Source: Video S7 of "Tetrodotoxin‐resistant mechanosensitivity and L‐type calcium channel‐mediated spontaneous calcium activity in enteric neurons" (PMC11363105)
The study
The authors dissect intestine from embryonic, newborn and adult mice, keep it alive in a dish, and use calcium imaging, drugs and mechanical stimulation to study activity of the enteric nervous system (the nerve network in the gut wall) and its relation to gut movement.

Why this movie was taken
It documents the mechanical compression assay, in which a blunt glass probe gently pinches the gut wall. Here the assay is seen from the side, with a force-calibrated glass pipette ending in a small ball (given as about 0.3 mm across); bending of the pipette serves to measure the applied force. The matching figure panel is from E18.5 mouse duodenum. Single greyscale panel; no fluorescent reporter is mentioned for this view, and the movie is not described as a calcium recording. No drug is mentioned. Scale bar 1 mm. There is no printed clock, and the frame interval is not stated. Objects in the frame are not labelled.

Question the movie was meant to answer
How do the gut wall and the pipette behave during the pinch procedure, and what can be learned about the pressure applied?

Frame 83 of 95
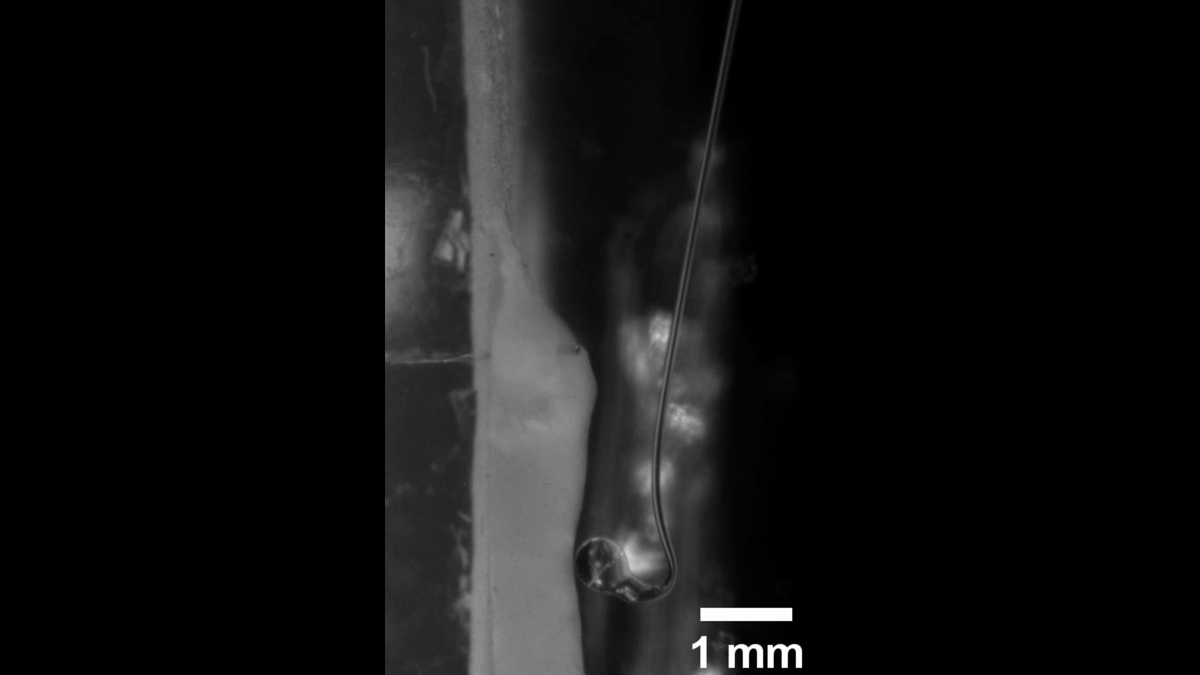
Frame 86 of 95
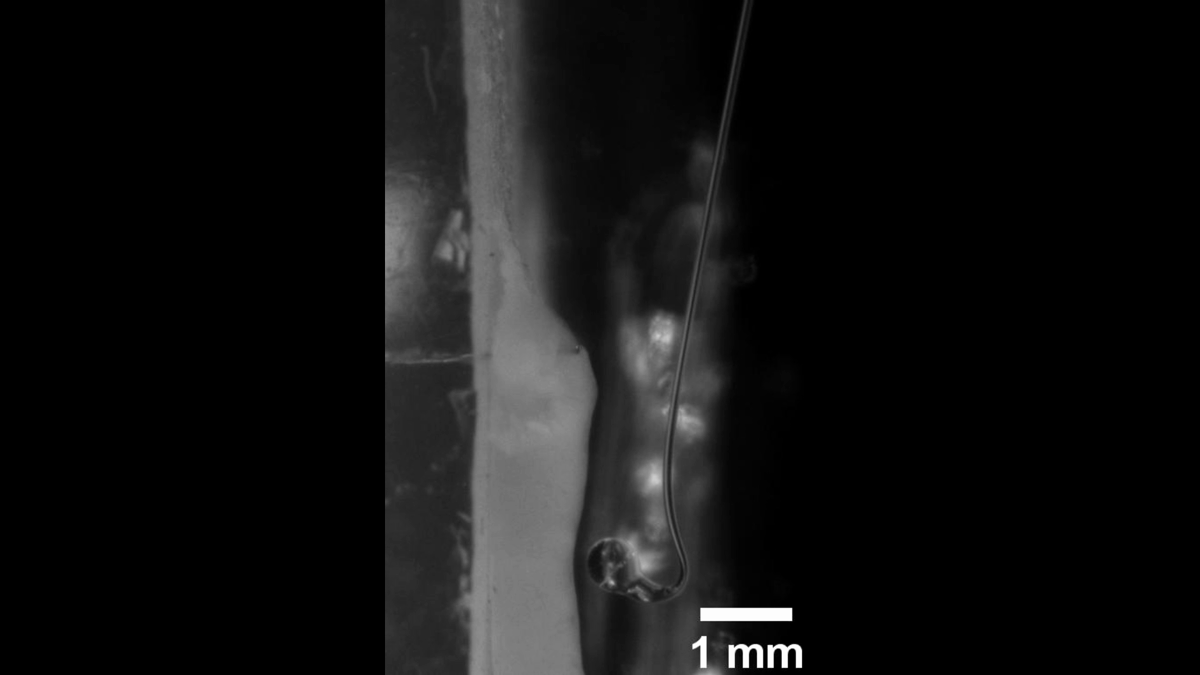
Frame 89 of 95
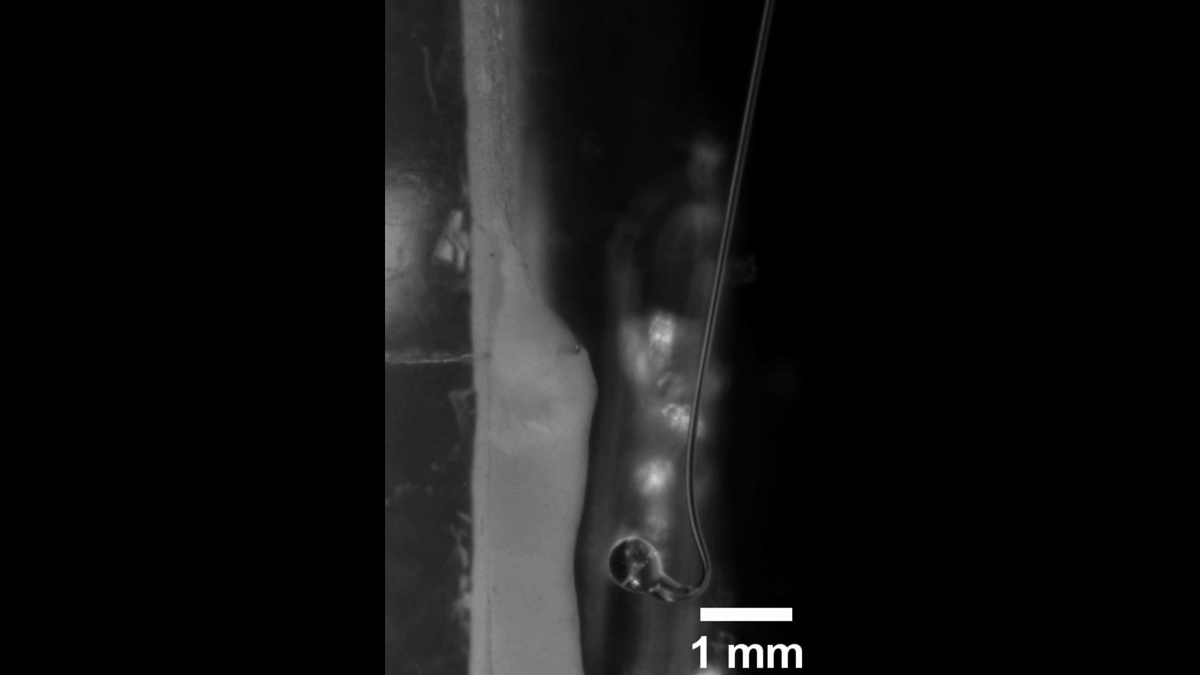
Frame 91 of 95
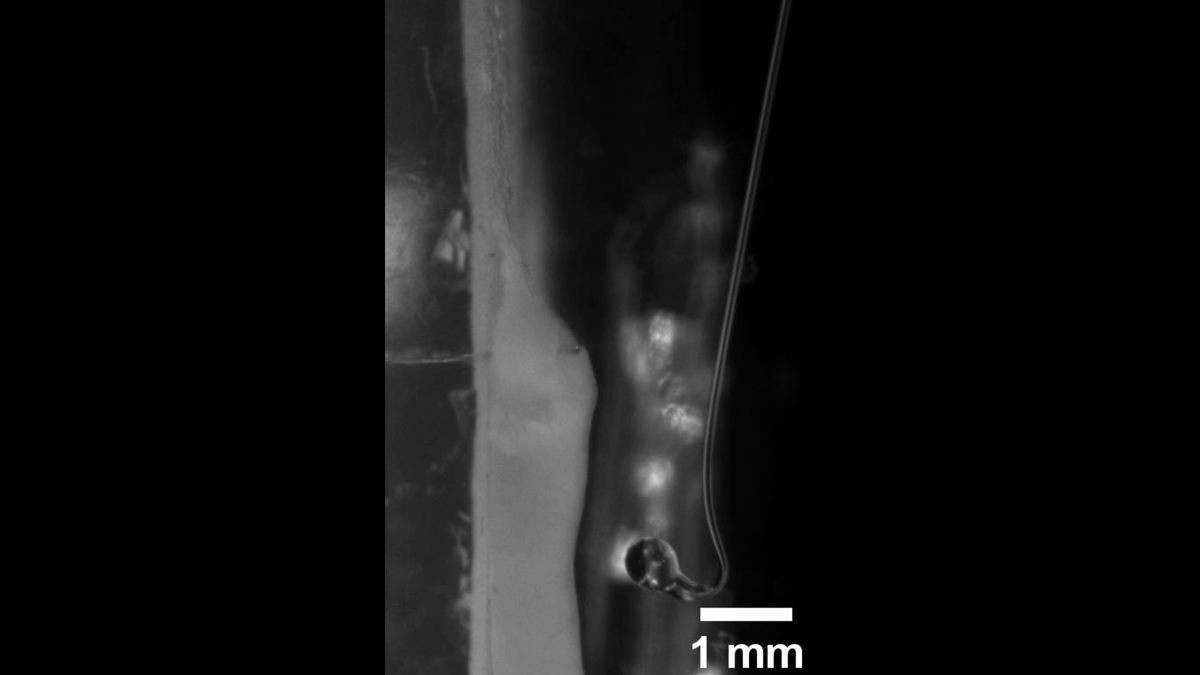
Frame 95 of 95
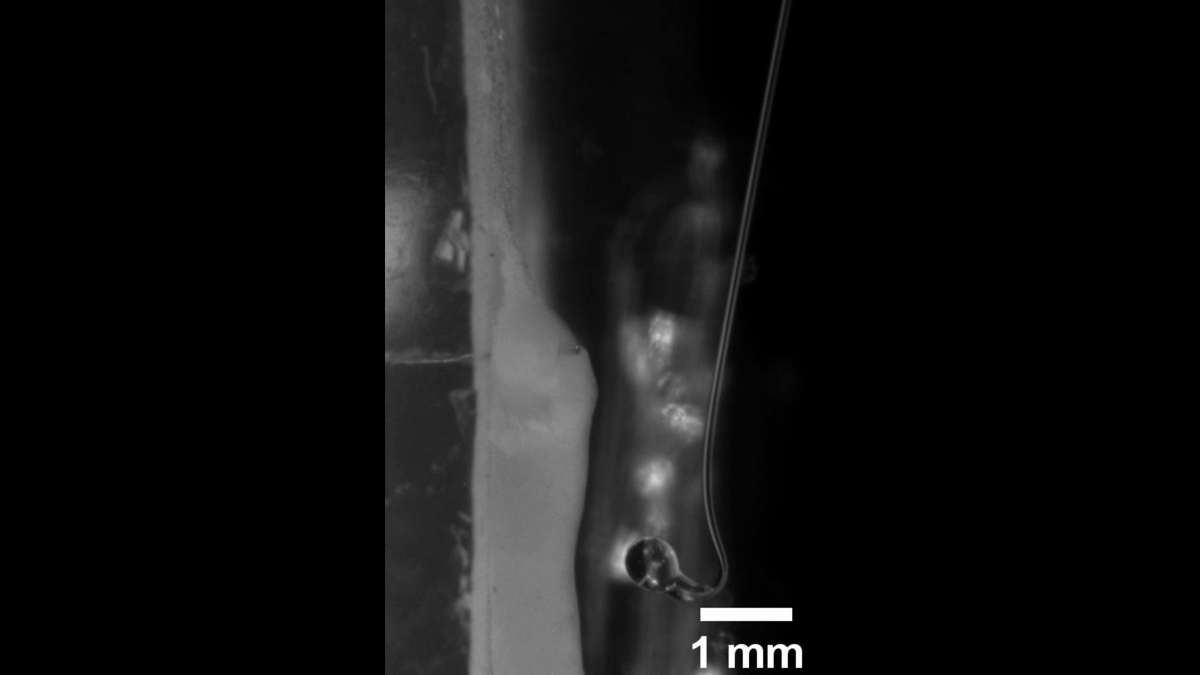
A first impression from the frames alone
The gut keeps a broad dent about 0.09-0.1 mm deep after the load is gone. Seen: the facing wall was smooth at 44-48. After separation at about 83 it stays concave, with almost no filling or deepening by 95, although the ball is clear and the shaft has its unloaded curve. Most of the rebound therefore came before release, leaving a much slower residue. Inference: displaced luminal fluid and mucosa return slowly, the matrix has crept, or circular muscle under the ball holds local tone. The last would be a non-propagating contraction hidden inside a passive-looking dent. Whatever the cause, tissue strain outlasts probe contact, so withdrawal does not end the mechanical stimulus, and a repeat pinch would start from a thinned tube.

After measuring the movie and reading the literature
Pinched fetal gut stays dented after probe leaves
In the one side-view film of a fetal mouse gut being pinched by a glass ball, the wall does not spring fully back: a shallow dent about a tenth of the gut's width is still there, only slowly refilling, when the film ends soon after the ball has gone.

What cannot be tested comes first. There is one side-view pinch, no clock, no drug and no long recovery, so the cause and lifetime of the dent cannot be fixed here. 

What is seen, in 1 of 1 side view: a fetal mouse duodenum is pressed by a glass ball and released, and the wall does not fully return. The edge is steady beforehand to about a tenth of a pixel. At separation (frame 83) it is 12-13 px inside its start, 8-9 px deeper than its flanks; at frame 95, about 11 and 7.5 px. Four thresholds agree and the frame-48 control is zero. The far edge stays put, so the projected tube is locally narrower.

Three corrections apply. By the movie's bar the dent is 136 falling to 120 um, but that bar makes the ball half a millimetre wide; the Fig 4a bar and the stated 0.3 mm ball put it nearer 70-90 um, a tenth of the gut's width. Refilling is slow, not absent: 10-18% in 12 frames. And it is uneven: the upper flank refills while the lower one sinks another 1.6-1.8 px before turning. The ball leaves with a jump as the wall drops back, which suggests a sticky contact.

The likeliest cause is incomplete passive recovery: the ball went in by about half the tube's diameter (approximate), nearly four fifths came back during withdrawal, and a slow tail is ordinary for wet soft tissue (established knowledge; embryonic parallel). The face-on movies help little. Of eight pinches only two could be tracked. Both leave lasting distortion, one of them under nicardipine, which speaks weakly against a need for muscle contraction. But in neither does it fade, and in S9 it grows from 2.2 to above 4 px over the following 40 s. That is not slow recovery; sliding, refocusing, which the paper mentions, or contraction would do it. A local contraction remains possible: the paper saw one with 7 of 10 pinches, and the lower flank's late inward move would fit.

I found no account of the residue in the text passages or in Figs 4 and 5, which show loading pressure and calcium. What remains is small: in this pinch, strain outlasts contact, the peak indentation probably exceeds the quoted 200 um, and the bars of Fig 4a and Video S7 disagree. That repeat pinches start from a thinner tube is untested.

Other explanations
1) Local circular-muscle tone: about 20% as main cause, 30-35% as contributor. For: paper saw circular contraction in 7/10 E18.5 pinches; lower flank moves inward 1.6-1.8 px after the ball leaves; growth of S9 distortion after release. Against: dent fixed at the ball's place and starts as incomplete return; lower-flank motion directly follows detachment; shape change lasts in nicardipine (1 clip, weak). One-sidedness is not decisive because the far side may be held. 2) Rolling or twist of a non-round tube: about 8% as sole cause; surface tracking was too noisy to exclude a contribution, but it would not obviously make a dent peaking at the ball row. 3) Lasting re-seating or plastic change rather than slow recovery: about 7% as a separate cause; the film is too short to tell. 4) Whole-tube shift: excluded by fixed far edge. 5) Edge-threshold or lighting artefact: excluded by four thresholds and flat control. Fluid displacement versus matrix creep cannot be separated.

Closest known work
Nearest opened: PMC7487363 (passages): quail embryo ECM-rich tissue, elastic response then slow creep; it also cites compressed cell aggregates with ~2 s and ~20 s relaxation and lasting shape change after release. Same class of behaviour; different tissue, not gut. What is left as new: one visible instance in fetal mouse duodenum, in this pinch assay. PMC11363105 (source, opened): same assay, loading pressure and contraction, no recovery. PMC4372409 (passages): mouse skin in compression, force relaxation, not residual dent. PMC8206791 (passages): active strain from circular contractions in fetal gut, not probe residue. Not opened, seen as search openings only: PMC4602087, PMC3388088 (enteric neurons respond to deformation), PMC8664829 (smooth muscle and gut-wall residual stress).

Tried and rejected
Whole-tube shift (far edge fixed). Threshold artefact. Optical flow and block tracking of the tube surface to separate thinning from roll: noisy, blocks near the left rim lock to static features, no verdict. First flow script on other movies gave no output. Block matching across pinches failed for 6 of 8: only 24-49 of 80-96 blocks matched in five and 30-39 of 90 in S8, so residuals of 10-20 px there are not evidence either way. Pre-pinch controls in those movies lie close to the reference frames, so they test tracking noise more than spontaneous drift. Template tracking of the ball fails in mid-contact, so peak indentation is approximate.

